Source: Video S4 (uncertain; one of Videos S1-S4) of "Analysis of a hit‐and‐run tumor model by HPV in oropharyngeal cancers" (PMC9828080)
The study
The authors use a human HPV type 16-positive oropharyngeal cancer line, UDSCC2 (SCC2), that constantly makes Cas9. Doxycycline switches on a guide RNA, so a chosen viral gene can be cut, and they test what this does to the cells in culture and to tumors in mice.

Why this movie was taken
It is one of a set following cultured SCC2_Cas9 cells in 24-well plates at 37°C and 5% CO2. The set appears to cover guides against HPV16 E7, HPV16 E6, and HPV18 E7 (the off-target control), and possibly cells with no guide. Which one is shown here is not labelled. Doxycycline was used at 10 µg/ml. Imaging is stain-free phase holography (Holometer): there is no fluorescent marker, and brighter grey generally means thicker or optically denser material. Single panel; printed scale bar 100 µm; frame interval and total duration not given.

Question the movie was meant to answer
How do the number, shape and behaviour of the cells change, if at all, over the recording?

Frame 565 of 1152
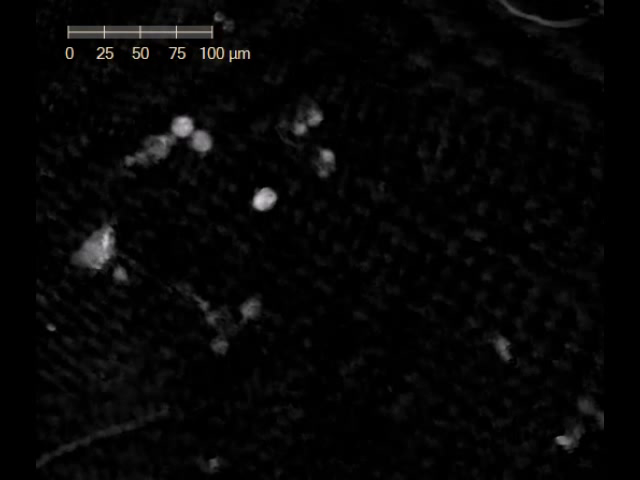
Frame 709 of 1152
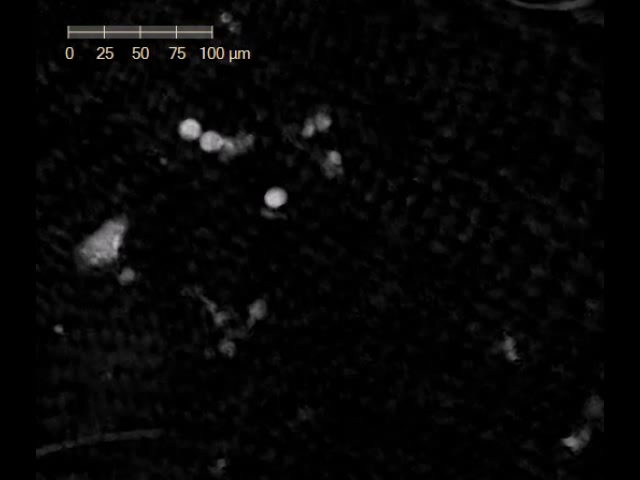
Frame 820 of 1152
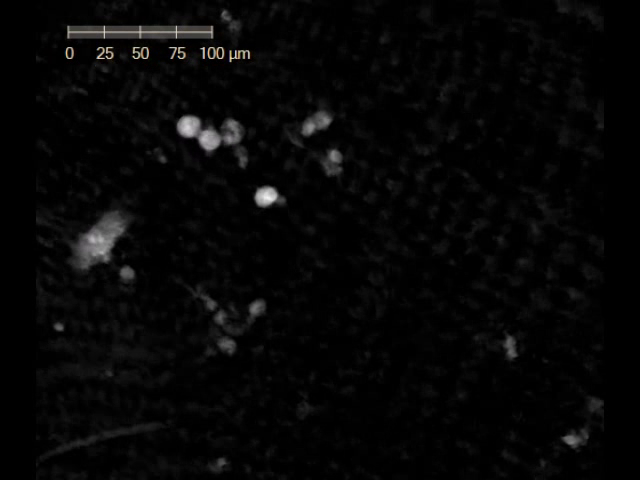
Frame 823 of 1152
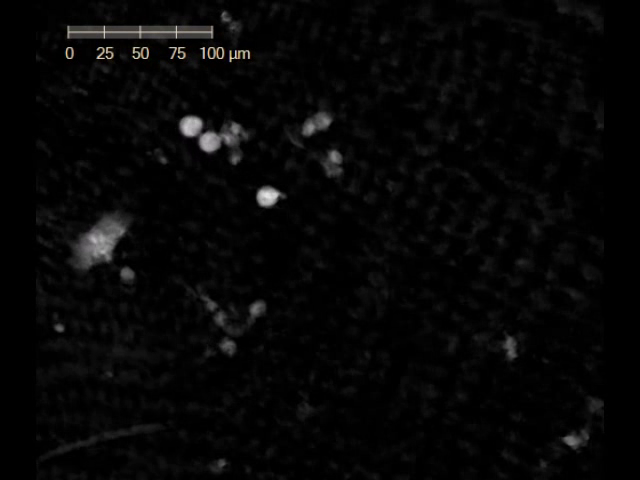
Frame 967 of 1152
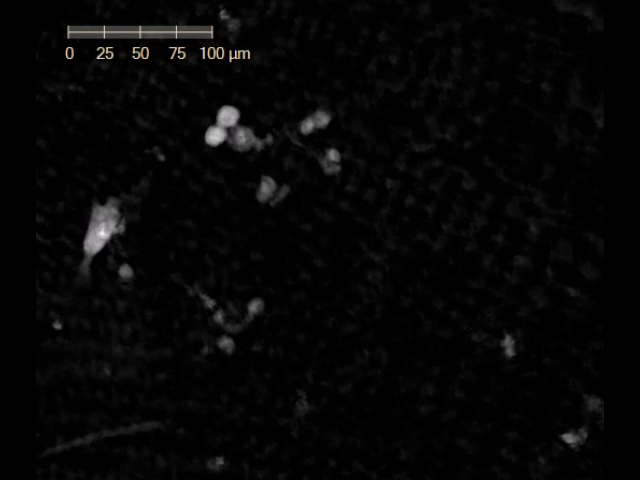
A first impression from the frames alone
The joined body keeps gaining optical mass without dividing while its neighbours stall. After joining, this body enlarges and spreads to about 55 µm by 907, then contracts. My notes put its final summed optical thickness at about 2.5 times that of the pre-division parent. The isolated cell stayed nearly constant until collapse, so a field-wide calibration change is unlikely. Phase integrates roughly to dry mass, so this suggests growth uncoupled from division. That would fit arrest with continued biosynthesis, polyploidisation or senescence, but also accumulation of material from neighbours. It is the one clearly growing body in a failing culture.

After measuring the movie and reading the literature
One sister-cell pair grows without visibly dividing
In one of five cell groups measured in a failing cancer-cell culture, a pair of sister cells gained about 2.6 times its starting material over 84 hours with no further division seen, both before and after the two pressed together into one body; why it did so was not tested.

What could not be tested comes first: the number of nuclei, DNA content, membrane continuity, arrest markers and the edit in this lineage are invisible here, and no second movie of the condition exists. The result is one body, 1 of 5 groups measured.

The first reader's growth claim holds for that body. A rounded parent divides cleanly between frames 143 and 145. Background-corrected signal is 70.5k before and 70.1k after division, 112.6k just before the daughters join at about frame 509, 113.5k just after, and 181.0k at the end. The ratio to the parent is about 2.6 at every threshold. The adjacent small body ends 4% higher, although it wanders by ±20% on the way, and signal rises while area shrinks. Drift, spreading or saturation do not account for it.

Three parts need changing. About 38% of the gain came before joining, and joining adds no step. Comparing two cells with one parent overstates the excess: per original daughter the end value is about 91k, 1.3 times the rounded parent, after 84 h, and growth halves late. Neighbours differ: 3 of 5 groups lost signal, but the upper-left group rose from 130k to 159k. The isolated cell neither divided nor grew, which counts against a general link between non-division and growth.

The outline does not show one cell. In JMV-95-0-s001.avi, a dividing culture, 2 of 2 clusters examined coalesce into similarly smooth bodies and one shows lobes again. Bands and lobes in our body near 981-1041 allow two apposed cells. A fragment of about 6.4k disappears into the lower daughter by frame 483, and the fast rise around 430-470 exceeds trend by about 9k, so 6-8% of the gain may be imported or due to a passing streak.

This field is flat in total signal while 3 of 3 other movies rise five- to nine-fold. With the paper's statement that only E7 cutting harms these cells, this is probably the E7 arm; that is inference, and only about half of bulk alleles were edited. Division blocked or delayed while biosynthesis continues is the simplest reading; cause is untested. Growth during Rb-axis arrest is already described for CDK4/6 inhibitors (PMC10912267, a check, abstract only, not opened).

The source paper does not report cell mass or joining in the text, Figure 1 or supplements examined. The observation is sound, but it is a single example of a known kind of behaviour.

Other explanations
1. One slow cell cycle, no lasting arrest (about 0.2). For: each daughter would be only about 1.3 times rounded-parent mass; the body rounds and brightens at the end, as before mitosis. Against: 84 h with no division seen while the other fields multiplied; processes persist at the end. Test needed: longer recording or DNA content; not available.
2. True sister fusion or late cytokinesis failure giving one polyploid cell (about 0.1; compatible with growth). For: one smooth body for about 53 h. Against: about 30 h of apparently full separation and the same smooth look in a dividing culture. Test needed: nuclei or membrane label; not available.
3. Material taken from neighbours (about 0.05 as main cause; a minor part likely). For: one fragment of about 6.4k reaches the lower daughter by 477 and is gone by 483, and the fast rise at 430-470 exceeds trend by about 9k. Against: this is 6-8% of the 110k gain; nothing comparable was seen entering later in the frames viewed.
4. Calibration, background, spreading or unwrapping artefact (about 0.05). For: standard wanders ±20%; display scale undocumented. Against: the wander does not follow the body, net +4%; threshold-independent ratio.
5. Senescence specifically: untested.

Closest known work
The only paper opened is the source, PMC9828080: same cells and treatment; reports killing, regained Rb and lost colonies, not single-cell growth. What is left as new against it is one tracked lineage whose signal rises 2.6-fold without visible division.

Not opened, title and abstract opening only, so only leads:
PMC10912267, nearest: CDK4/6-inhibited cells arrest in G1 but continue to grow in size, hiding the arrest in ATP-based assays. Same: growth without division. Differs: drug not E7 loss; population assays, not one lineage.
PMC6539191: senescence after E6/E7 repression depends on active mTORC1 in normoxic HPV-positive cervical cancer cells. Differs: cell type; no per-cell mass in the abstract.
PMC12523980: phase imaging of senescent mesenchymal stem cells shows larger area and raised dry mass. Differs: cell type, replicative senescence.
PMC9957731, PMC8435787: polyploid giant cancer cells by nuclear fusion, endoreplication or cell fusion. Differs: no nuclei are visible here.
PMC4127252: Cas9 cutting of HPV16 E7 causes apoptosis and growth inhibition in SiHa and CaSki. Same target; cell mass not mentioned in the abstract.
Against these leads nothing in principle is new; what remains is a single example in an E7-edited oropharyngeal line, if this is that arm.

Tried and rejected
Rejected: field-wide gain drift (standard net +4%, though it wanders ±20%); threshold or spreading effect (same ratio at three thresholds and with none; mass rises as area falls); saturation and duplicated frames; a step at joining (112.6k vs 113.5k); mass import as main source (6-8% of gain). Rejected as evidence of fusion: smooth outline. Corrected: growth did not start with joining; the upper-left neighbours did not simply stall.

Failed or not usable: the faint speck, whose fixed disc drifted off it; automatic tracking of the comparison cluster in s001, lost between frames 191 and about 420, so only later values are used; that cluster's identity between those frames was followed only by eye at coarse spacing. Cross-movie single-cell mass gave a median of 59k here and 30-38k in the others: it would suggest cells here were already heavy early on, which could mean either earlier enlargement or a different scale, and it rests on 23 detections of a few cells, so it is reported but not used. The number of cells inside the joined body could not be determined.

